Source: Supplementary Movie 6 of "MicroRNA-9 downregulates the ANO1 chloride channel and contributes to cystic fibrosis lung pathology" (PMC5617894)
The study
The authors work on the chloride channel ANO1 and the microRNA miR-9 in airway epithelial cells. They test an oligonucleotide, a target site blocker (TSB), designed to cover the miR-9 site in the ANO1 3'UTR, against a control oligonucleotide.

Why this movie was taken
It is the control condition of a mucus dynamics assay. Primary human bronchial epithelial cells from CF patients (F508del/F508del), fully differentiated at an air-liquid interface, received TSB control. They were washed in medium for 30 min, then 1.0 µm yellow-green fluorescent beads in medium were added to the apical face; the paper's methods place this 30 days after transfection. The beads are the only stated fluorescent marker, shown in grey. Single panel, widefield microscope, 63× objective. The movie description gives 250 frames per second; the methods say one image every 3 ms. Playback speed relative to real time is not stated. No clock or scale bar is visible in the first and last frames.

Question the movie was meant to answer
How, if at all, do beads move over the surface of control-treated CF cultures?

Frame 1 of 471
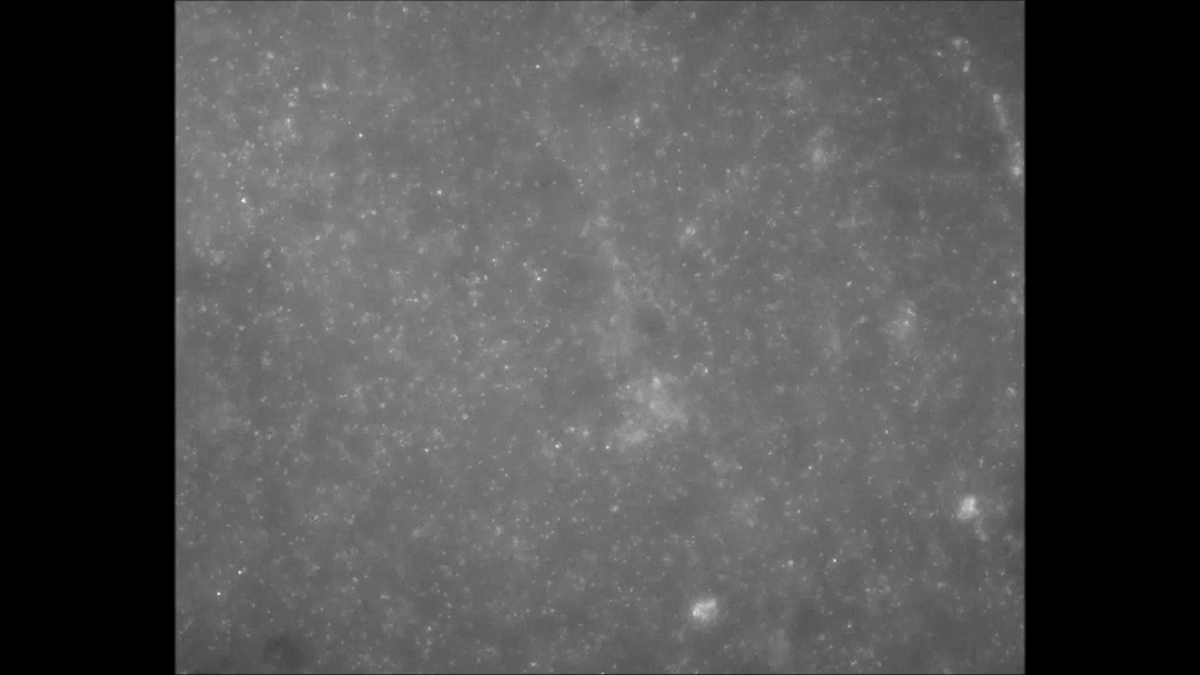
The airway epithelium here is a sheet of ciliated and mucus-secreting cells, differentiated at an air-liquid interface. Normally, secreted chloride draws water onto the surface, so cilia beat in a thin liquid layer and push the overlying mucus along. In these F508del/F508del cells, CFTR is misfolded and little of it reaches the apical membrane. Chloride secretion is therefore poor, and the surface tends to dehydrate, leaving sticky mucus that cilia struggle to move. ANO1, a calcium-activated chloride channel, offers another exit for chloride, and the study's blocker is designed to keep miR-9 off the ANO1 message. The control oligonucleotide should leave that repression in place, so this culture gives the baseline.

The cells and cilia are unlabelled; the beads report the motion of the fluid or mucus holding them. Beads are scattered over the whole surface, many as separate points and others in hazy clumps and a short strand. The clumps are probably beads caught in residual mucus, though beads stuck to each other or to shed cells would look similar. Blurred points suggest that beads lie at several depths. One still frame cannot show whether they are carried, jostled or stuck, and the wash and added medium may have temporarily rehydrated the surface.

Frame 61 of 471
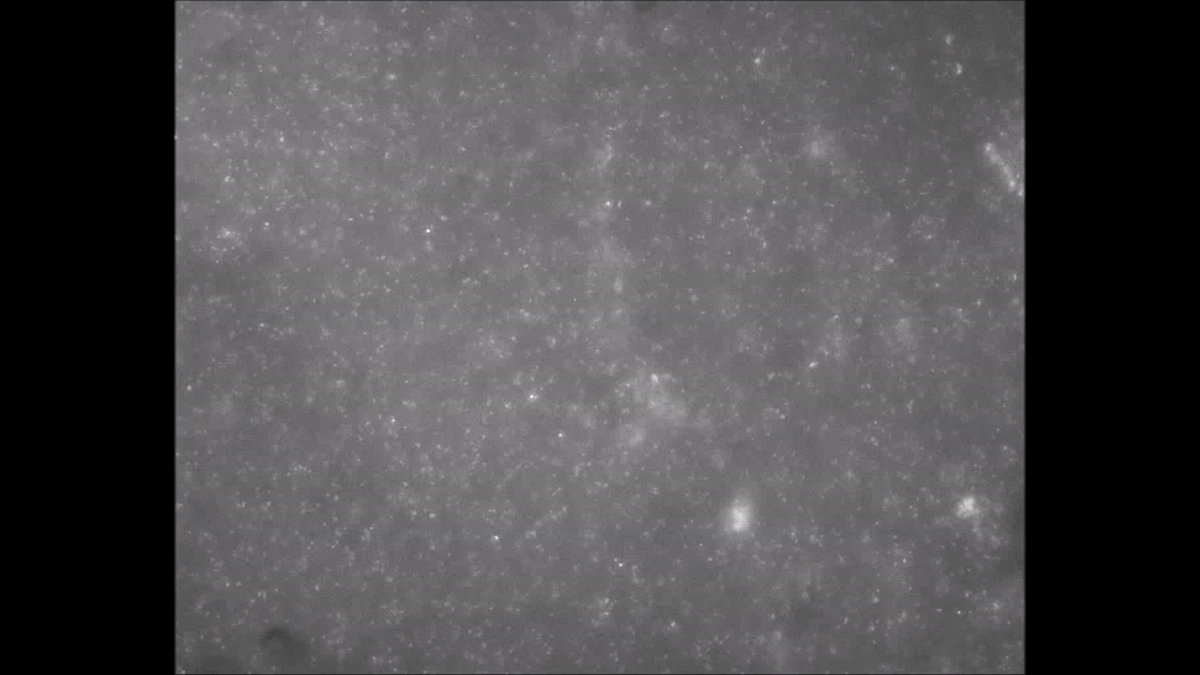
The control CF surface already drives a shared stream of loose beads past material that stays anchored. Through the middle of the field and toward the side away from the strand, fine beads run from the edge nearest the compact clump (upstream) toward the opposite edge (downstream), by about 1% of the field's width at each new image. Wherever their motion can be resolved, none runs back. Lanes differ: beads near the side edge away from the strand hardly move. In washed human bronchial cultures, cilia drive such bead tracks and beads stay still where ciliated cells are lacking (PMC5799192), so local ciliary beating is the likely drive; residual flow from the added medium could contribute.

One compact bead-bearing clump rides the same way for about a tenth of the field, leaning toward the strand's side, and slows toward the end. It also blurs, so it probably tumbled or changed depth. The large hazy clump beside its path and a bright neighbour farther along hold their places, so this is not the culture or stage drifting. They fit mucus tethered to the cells, although adherent debris would look the same. The strand at the field's edge swings instead of travelling, as a soft thread held at one end would.

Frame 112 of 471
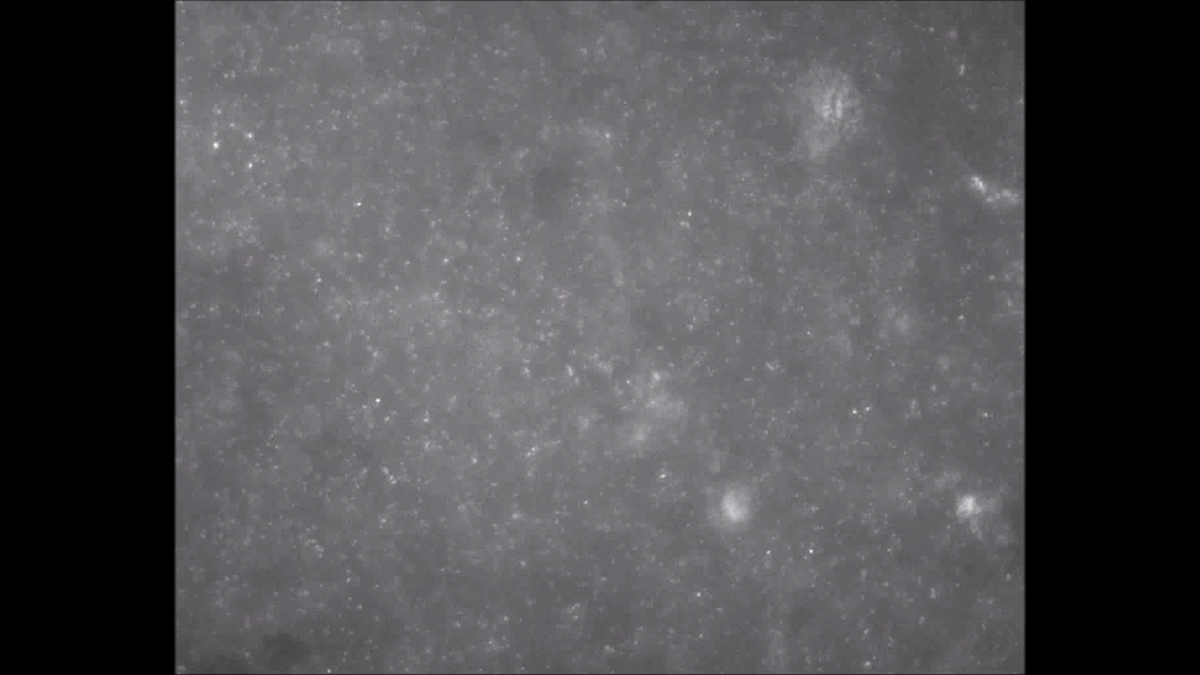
Transport over the control CF surface does not run down: loose beads keep streaming downstream by the same step, in the same lanes, as before. What stops is the load. The clump that travelled earlier has almost halted beside the hazy clump while the stream continues past it, so it was probably caught by mucus or settled into a weakly driven spot.

A broad, blurred, bead-bearing patch enters from behind the strand, crosses about a fifth of the field inward and bends downstream. Its first steps are long, then they level off at about 1% of the field per new image. The strand swings and bends as the patch goes by, yet stays in one piece with one end near the field's edge, as a tethered mucus thread pushed by a passing load would. The patch is blurred while nearby beads are sharp, so it probably drifts at another depth.

On the far side, opposite the strand, one bright bead creeps inward by about 2%. The loose beads around it drift inward too, so it follows a slow margin of the same stream instead of opposing it. Sharp differences in speed over short distances fit patchy ciliary drive better than a uniform push from the added medium, though residual flow is not excluded.

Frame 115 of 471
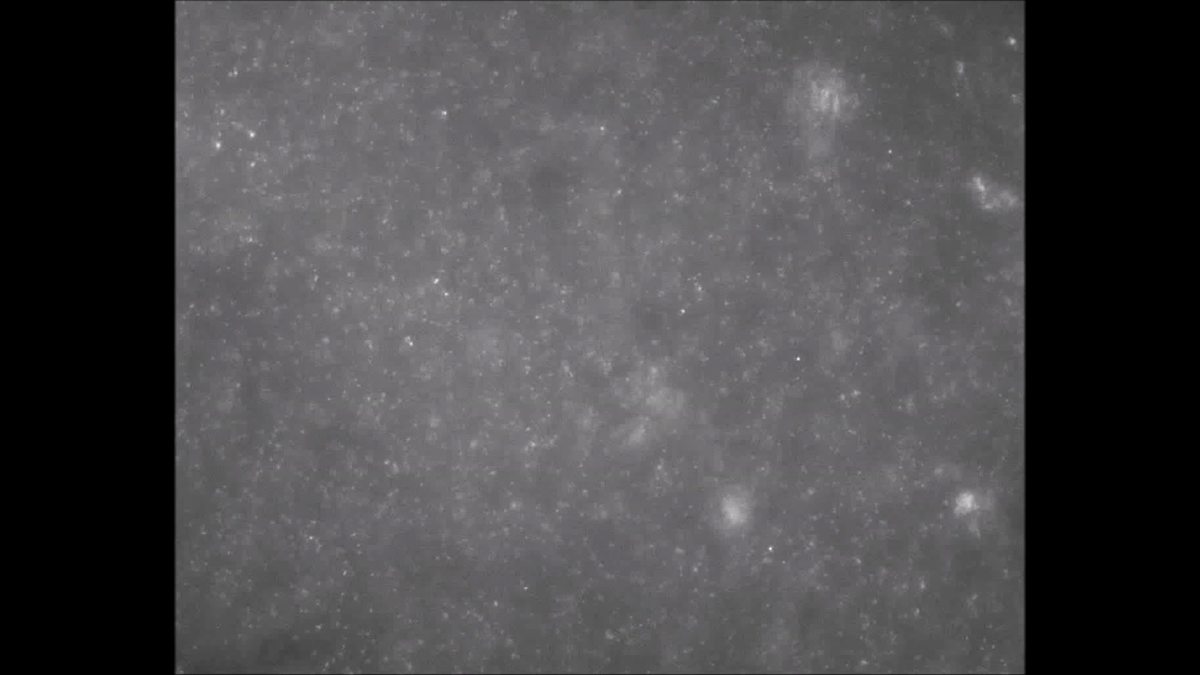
The control CF surface continues unchanged: the loose beads take one more step downstream, of the same size and in the same lanes as before. Most of the bright points that seem to vanish have simply moved on with the stream, which carries some beads by more than 1% of the field in one new image, though changes of depth probably remove a few.

The anchored fraction holds. The halted clump, the large hazy clump, the bright neighbour and the strand stay nearly in place. A tight group of single beads on the far side also looks fixed, but its brightest member shifts very slightly inward with its slow neighbours, so it is in a sluggish part of the stream and not tethered.

The blurred patch moves about 1% farther downstream, and the haze trailing behind it lengthens toward a small knot that has been in the same spot since the start. Either the knot's mucus is catching the patch's trailing edge, or the two overlap at different depths. The field dims slightly, but bead displacements stay normal, so there is no burst or pause in transport here.

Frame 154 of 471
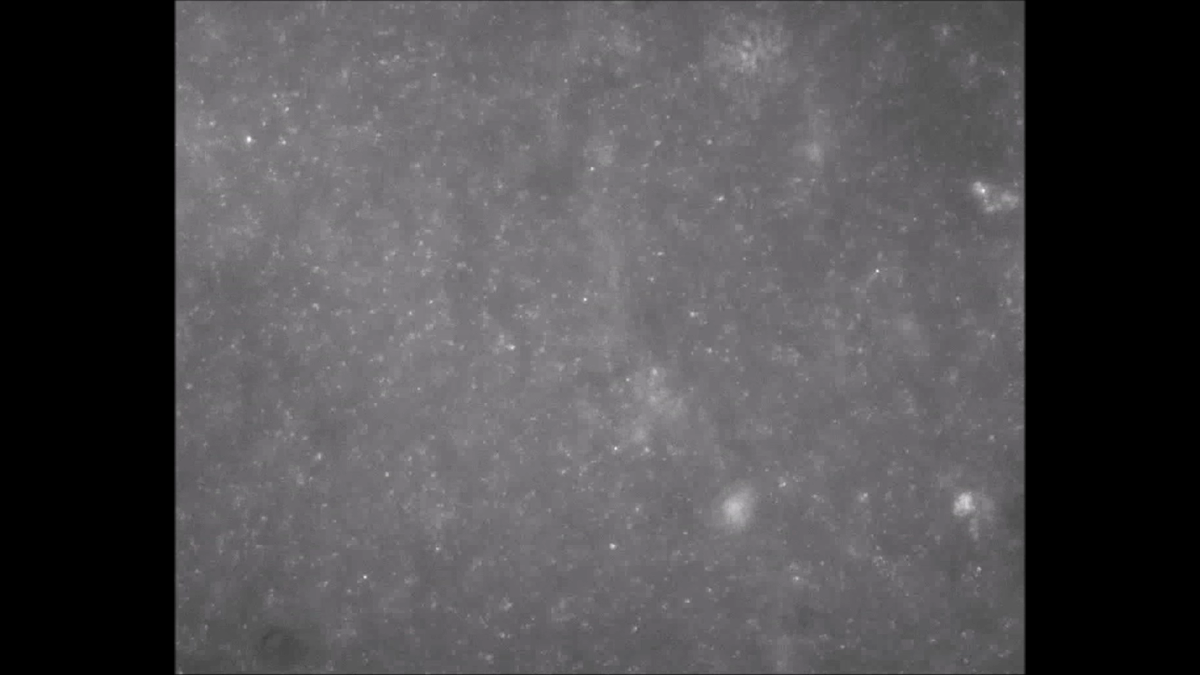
The CF surface carries a soft aggregate past a held knot, and the two part. The blurred patch moves about a tenth of the field inward and downstream at an even pace, while the knot behind it stays put. The haze between them lengthens, then thins until no clear bridge remains. The knot was already there before the patch arrived, so it is not a piece torn off. More likely, tethered mucus on the knot briefly caught the patch's trailing edge and was stretched before letting go. Overlap of two objects at different depths would look similar.

Loose beads keep streaming downstream at an unchanged step, so neither this local snag nor any fading of flow slows the whole surface. On the far side, the bright bead moves inward by nearly 4% of the field and slightly downstream, with the slow beads around it. Bead and patch approach each other across the field, yet both also progress downstream, as currents converging on a shared stream would carry them.

The halted clump, its bright neighbour and the strand hold their places, so the motion belongs to the fluid and loose material and not to the culture.

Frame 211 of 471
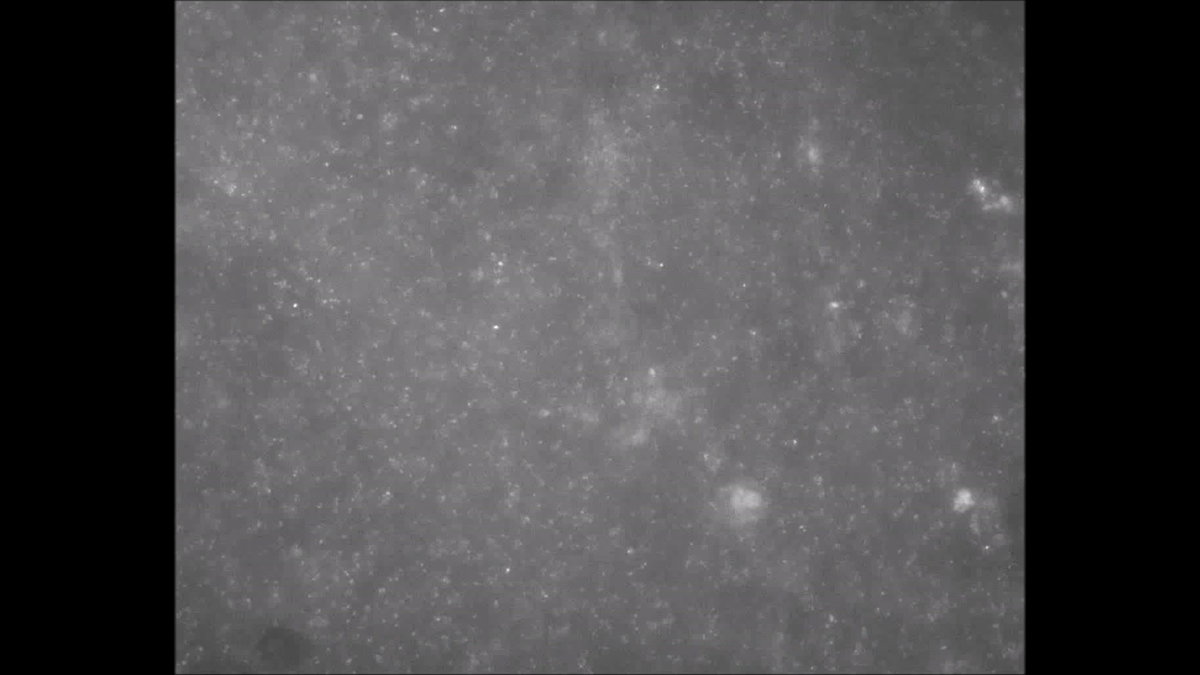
The blurred patch leaves the direction of the surrounding stream, which suggests that it rides at another depth. It swings round and crosses about a fifth of the field back toward the middle, becoming fainter and more spread out until it overlaps a vertical haze already there. Sharp loose beads near the end of its path keep running downstream, against it. A slower or recirculating layer above the beads would explain this; the fading could be loose mucus dispersing, or the patch moving farther out of focus. Its path also takes it away from the knot, so no stretched thread is pulling it back.

On the far side, the bright bead travels about a tenth of the field inward and downstream. Its steps lengthen from well under 0.5% to about 0.5% or more of the field as it leaves the slow margin and joins the faster stream. That is a bead crossing from a weakly to a strongly driven area, with no need for a pulse.

The mid-field stream keeps its pace. The strand, knot, hazy clump and bright neighbour stay put and the halted clump barely shifts, so the anchored fraction persists beneath or beside the moving material.

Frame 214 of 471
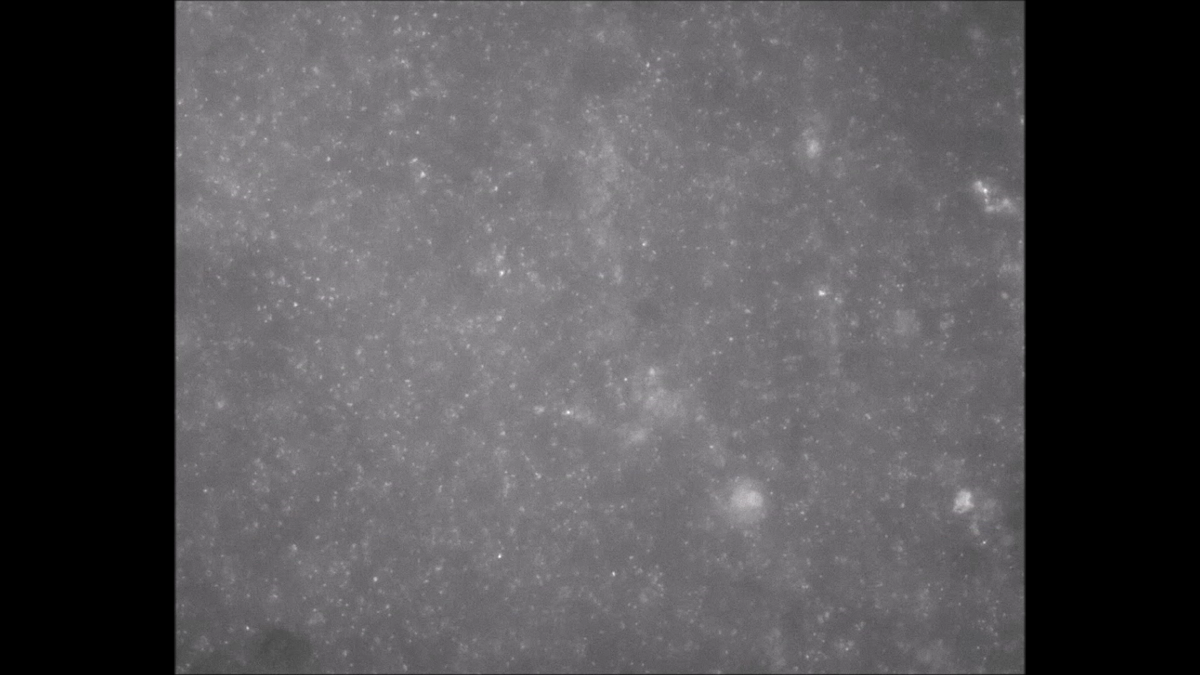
The control CF surface keeps moving its loose beads in one organised stream past anchored material. Beads toward the strand's side take oblique steps of up to about 2% of the field, inward and downstream; mid-field beads step about 1%, almost straight downstream; those on the far side creep inward. These are the same directions and sizes as in the preceding images, so this is a continuing pattern and not a new alignment.

The bright far-side bead is still there and shifts by just under 1%, now mostly downstream, consistent with its entry into the stream. The strand, the large hazy clump and the faded patch near the centre almost keep their places, so a stage shift is unlikely. The simplest reading is fluid carrying loose beads past mucus or debris held on the epithelium, with the drive differing from place to place. Cilia are the likely source, though residual flow cannot be ruled out. The image brightens and sharpens here, but the displacements do not change with it.

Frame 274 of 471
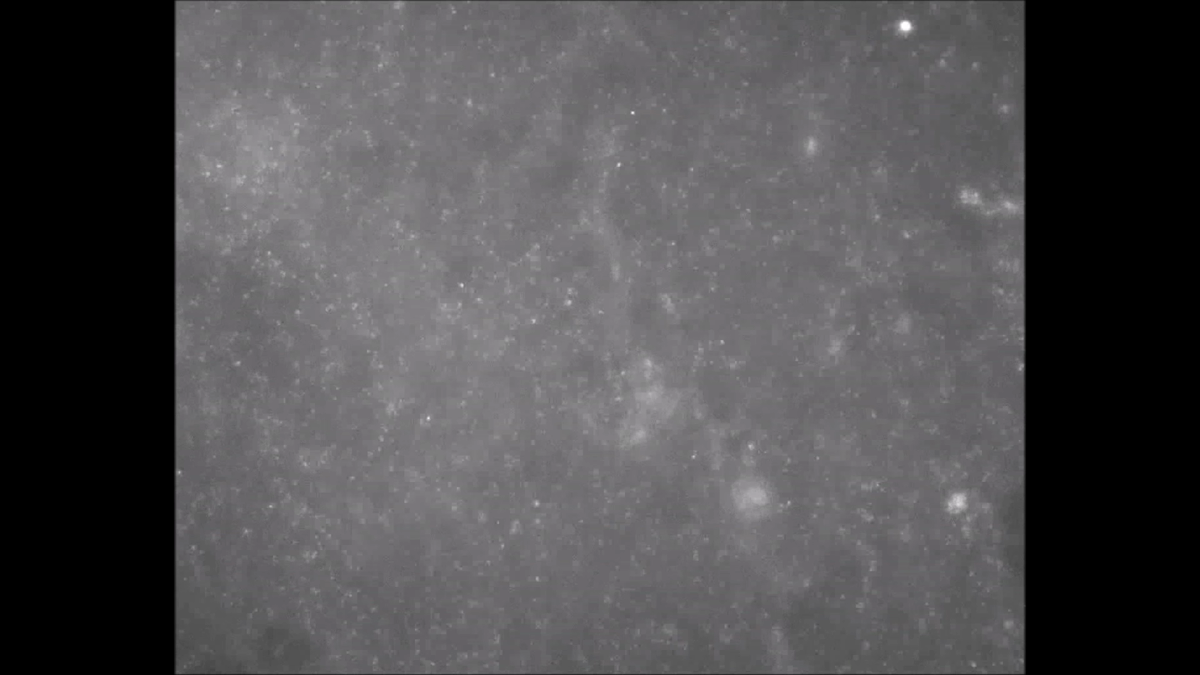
The CF surface keeps sliding loose material past mucus that stays held. One bright bead enters near the upstream edge and passes between the halted clump and its bright neighbour, covering about a sixth of the field in nearly even steps of 1 to 2%, before it dims among other beads. The two clumps barely move, so fluid flows freely between anchored plugs. Mid-field beads stream on at their earlier pace.

The strand slowly straightens and its inner end creeps inward, as a soft mucus thread would when pulled against a tether. Beside it, a blurred body appears at the field's edge late in this interval. It moves inward and then downstream, sharpening into a compact, very bright spot, and its steps lengthen to about 4% of the field as it nears the downstream edge. It is probably a bead aggregate crossing into focus and into a faster layer, so a large load can outrun the loose beads.

The haze where the travelling patch faded holds its place; patch and older haze cannot be told apart. On the far side, a bead-bearing haze builds up with little sideways movement, from gathering mucus or from material rising into focus.

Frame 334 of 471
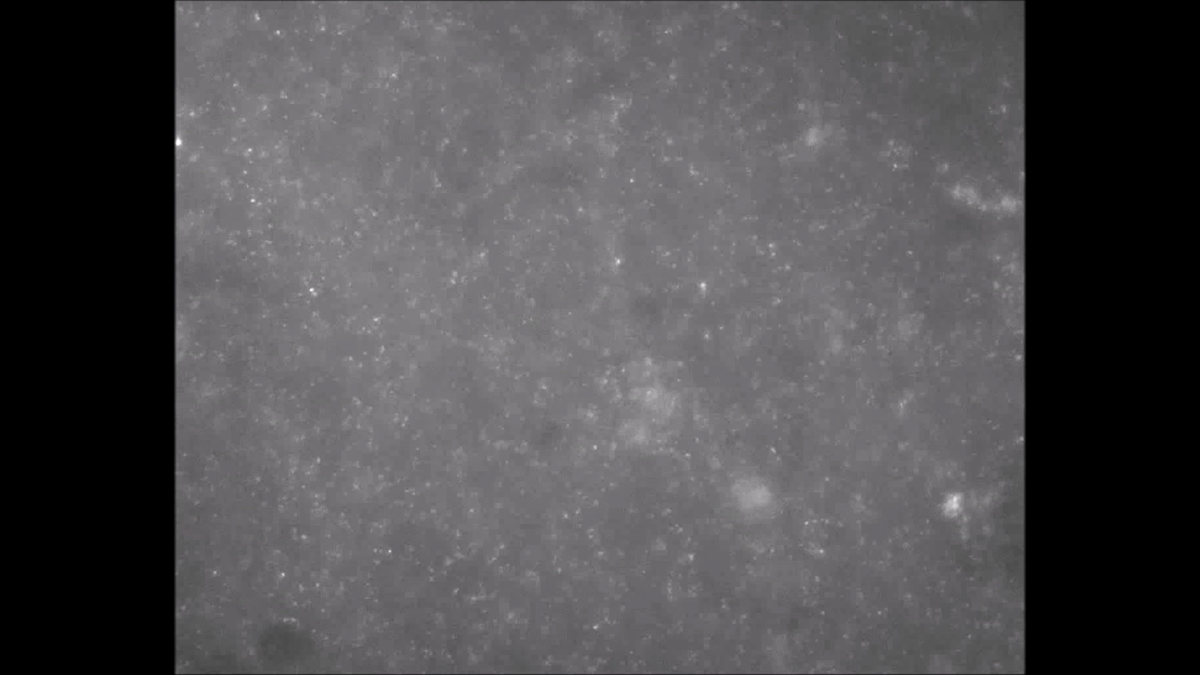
The control CF surface still carries loose beads locally while most mucus-like material stays held. One bright bead appears beyond the large hazy clump near the centre and travels downstream for about an eighth of the field, alongside the faint streak leading away from that clump. Its steps shorten from nearly 2% to about 0.5% of the field, and it dims. The loose beads it moves among also slow from one end of its path to the other, while the mid-field stream keeps its pace, so the bead has probably entered a weakly driven area and need not have met stickier mucus. A path rising out of focus would also look shorter.

The very bright spot is gone at once: it was already moving fast close to the downstream edge and has been carried out of view, so it was never anchored. The bead-bearing haze that built up on the far side spreads inward and thins, which fits loose mucus dispersing, or defocus, more than lasting accumulation. The strand and the clumps nearby barely move, so tethering persists without halting local transport.

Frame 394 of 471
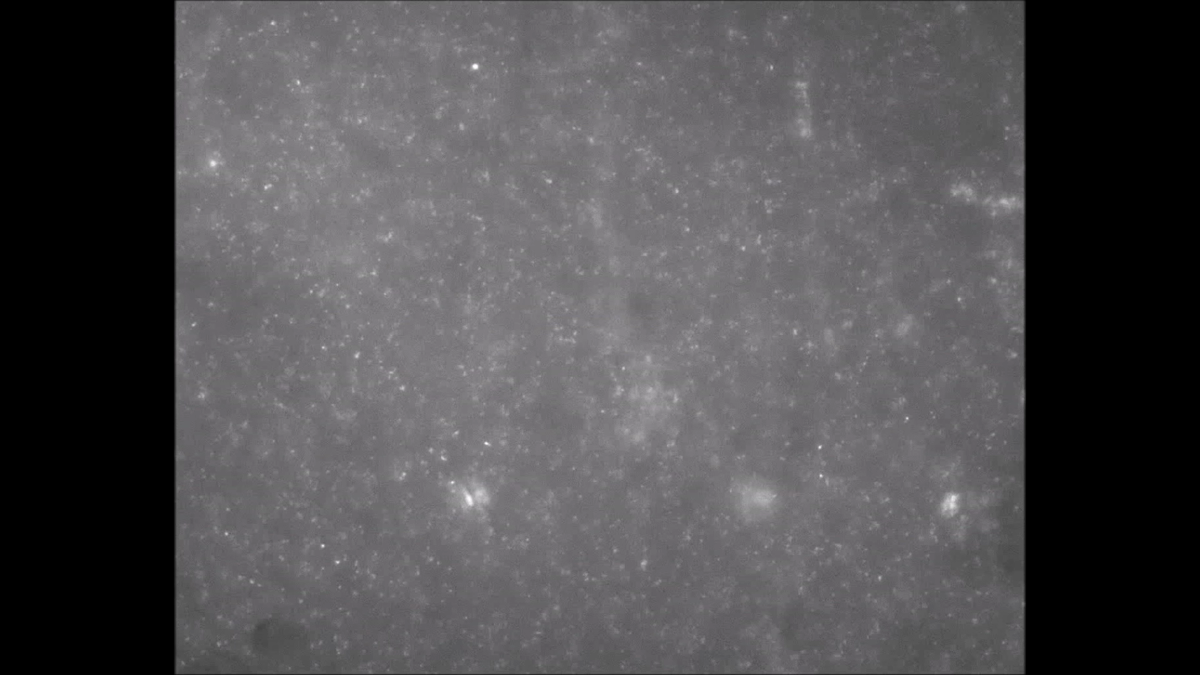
The control CF surface can move a large load as well as loose beads. A very bright body, probably a bead aggregate bound by mucus or debris, enters over the upstream edge and crosses about a fifth of the field downstream, leaning toward the far side. It starts at about 2% of the field per new image and eases to a little over 1%. Loose beads beside it take similar steps in much the same direction, so aggregate and beads share one current and mucus drag is not obviously holding the load back. It becomes a haloed, lobed clump, as a tumbling aggregate or one changing depth would.

Near the far-side edge, another bright bead creeps inward, covering only about 4% of the field. It lies in the slow margin, where loose beads also barely advance. Such unequal transport fits patchy ciliary drive.

The strand, the large hazy clump, the halted clump and its bright neighbour nearly hold their places. The knot near the strand gains a second bead cluster on its downstream side, and the two persist as a short beaded row. That fits mucus drawn out from a tether by the stream, though refocusing could contribute.

